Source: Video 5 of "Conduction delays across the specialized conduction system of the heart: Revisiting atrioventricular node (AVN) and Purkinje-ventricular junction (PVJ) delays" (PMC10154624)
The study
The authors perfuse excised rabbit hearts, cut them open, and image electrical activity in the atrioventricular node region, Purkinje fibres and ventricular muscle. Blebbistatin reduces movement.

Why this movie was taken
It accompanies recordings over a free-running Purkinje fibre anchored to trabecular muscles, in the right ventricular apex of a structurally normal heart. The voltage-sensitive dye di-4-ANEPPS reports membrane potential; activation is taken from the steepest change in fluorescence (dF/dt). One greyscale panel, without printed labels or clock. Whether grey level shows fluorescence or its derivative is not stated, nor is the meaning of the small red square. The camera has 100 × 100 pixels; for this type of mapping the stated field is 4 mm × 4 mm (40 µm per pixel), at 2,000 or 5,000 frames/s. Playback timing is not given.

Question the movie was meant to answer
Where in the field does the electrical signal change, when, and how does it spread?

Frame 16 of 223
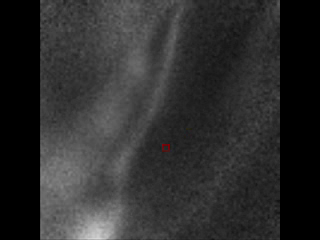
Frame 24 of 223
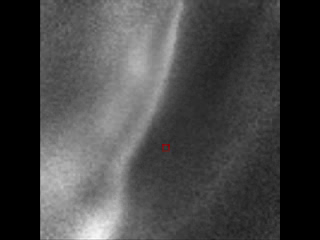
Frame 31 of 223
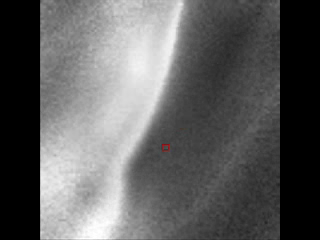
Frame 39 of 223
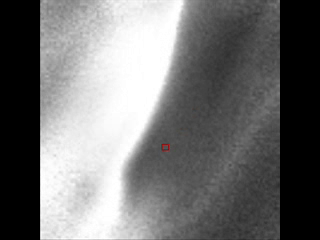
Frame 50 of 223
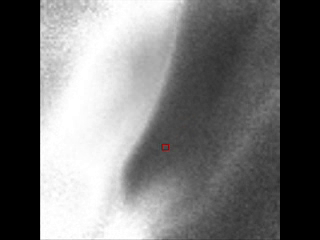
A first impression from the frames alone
A focal early site within the muscle: one small spot brightens ahead of its surroundings and later is first to fade. Frames 16-31 show a small spot brighter than the muscle around it. By frame 45 a dim oval opens at nearly the same place, then enlarges at frames 50-65 outward and downward. If the display is scaled dF/dt, a place that rises early and finishes first is an early activation site. The notes put the earliest near-side peak on the strand. This spot lies inside the muscle, so it could be a Purkinje-muscle junction reached by a branch out of sight, or a wave surfacing from below. The strand beside it peaks at a similar time, so the lead is small. Identity is inference; the spatial coincidence is seen.

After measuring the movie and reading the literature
Early spot lies inside paper's earliest mapped region
In one recorded activation, a small patch of heart muscle begins to activate slightly before the tissue right around it, but it peaks together with the nearby edge labelled as Purkinje fibre and sits inside the region that the authors' own activation map already shows as earliest.

The question is whether one small spot of muscle, away from the presumed Purkinje line, fires first. The evidence is one spot in one activation of one movie. The standard test, peak dF/dt, came out against it; raw traces, a second beat and histology were not available.

The movie is not what its file number suggests. Its wave pattern matches Figure 5, a septal papillary muscle in a 5 mm field in sinus rhythm, and not Figure 4B. Other files carry titles that disagree with the text's numbering. The bright line is the border between tissue labelled ENDO and tissue labelled PM, with PF written on it; its pixels carry two pulses, at the times of the two sides.

The display looks like the derivative scaled to each pixel's own peak, since nearly every pixel reaches white, most for one to three samples (inference). Only about 60 samples are distinct.

The spot is real. In 5 of 5 samples at frames 16-31 it is the brightest interior point and exceeds every point of a surrounding ring. Its half-rise time is a closed minimum, 0.78 samples deep, kept in all 40 noise trials, about 0.4 ms at an assumed 2,000 frames/s. At 30% and 80% of the rise the minimum is not stable under noise, and just before frame 16 other interior points were brighter.

At peak the spot (6.54) ties with the strand (6.71 on the same row, 6.47 higher up) and no closed minimum remains. A comparable early foot occurs at another patch, and earlier ones at lower left. The fade is only partly coincident: the first dip away from the edge is on the spot, but next to the strand it starts as early, and the fading centre soon lies there, about 25 pixels away. The spot reaches half-fall later than the gap beside it.

Its pulse is wider on both sides than in that gap, though another patch is wider still. Mixing of signals from more than one depth is a fair inference; the Methods describe such summing and a 13 ms derivative kernel. No doublet is resolved, and the cause is untested.

Figure 5 already plots a strip beside the PF label as the earliest isochrone, and the spot falls inside it. Early endocardial areas are already used as markers of active Purkinje-muscle junctions in rabbit right ventricle.

So this is a sub-millisecond detail of an early region the paper already maps. A separate junction under it is possible (15-20%) but cannot be told from optical mixing. In 0 of 5 other movies opened does this field appear, so repetition is untested.

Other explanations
(1) A separate Purkinje-muscle junction, or a wave surfacing there. For: closed half-rise minimum; first interior dip at the same place; later spread outward. Against: peak lead over the strand is only 0.17 sample on the same row and reversed higher up; equally early or earlier feet elsewhere; 50% fall centre lies about 25 px away beside the strand. Upstroke asymmetry does not decide: rise/fall 0.96 at the spot, 0.98 in the gap. About 20%.
(2) Display, filter or scatter effect: per-pixel scaling, smoothing, or light scattered from other early tissue raising the foot. For: pulse broadened on both sides, not simply shifted; a dark patch beside it from frame 9 sharpens contrast. Against: half-rise minimum survives added noise; most pixels sit at 255 for only 1-3 samples, so clipping is minor. About 15%.
(3) Pure noise or frame repetition: excluded for the half-rise minimum by checks.

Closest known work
PMC10154624 (source, opened): Figure 5 shows the same early strip; differs in not resolving or naming a spot within it. Left as new: only a sub-millisecond early foot at one point of that strip.
PMC12089142 (nearest other paper, opened at passages): rabbit RV endocardial optical mapping with di-4-ANEPPS and blebbistatin, with the intact Purkinje system; treats areas of early activation as surrogates of active Purkinje-muscle junctions. Same kind of early site; differs in studying ischaemia.
PMC4400155 (opened at passages): rabbit optical upstroke split into depth-weighted and lateral-scatter parts; supports caution about early feet; near-infrared dye, different preparation.
PMC6010581 and PMC3917859 (search abstracts only): sheep Purkinje-muscle junction mapping, and rabbit modelling of discrete junctions.

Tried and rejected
Peak-time closed minimum (depth 0, falls on the strand). 30% and 80% rise minima as further support (0.08 deep at another patch; unstable under noise). Strict coincidence of rise and fade centres (holds only for the first 5% of fall and away from the edge). Upstroke asymmetry as a depth test (spot and gap alike). Repeat in other movies (none opened shows this field). Clipping and noise as the cause of the half-rise minimum. An exact millisecond scale: 2,000 frames/s is assumed from rough agreement with Figure 5's 1 ms isochrones, not established.

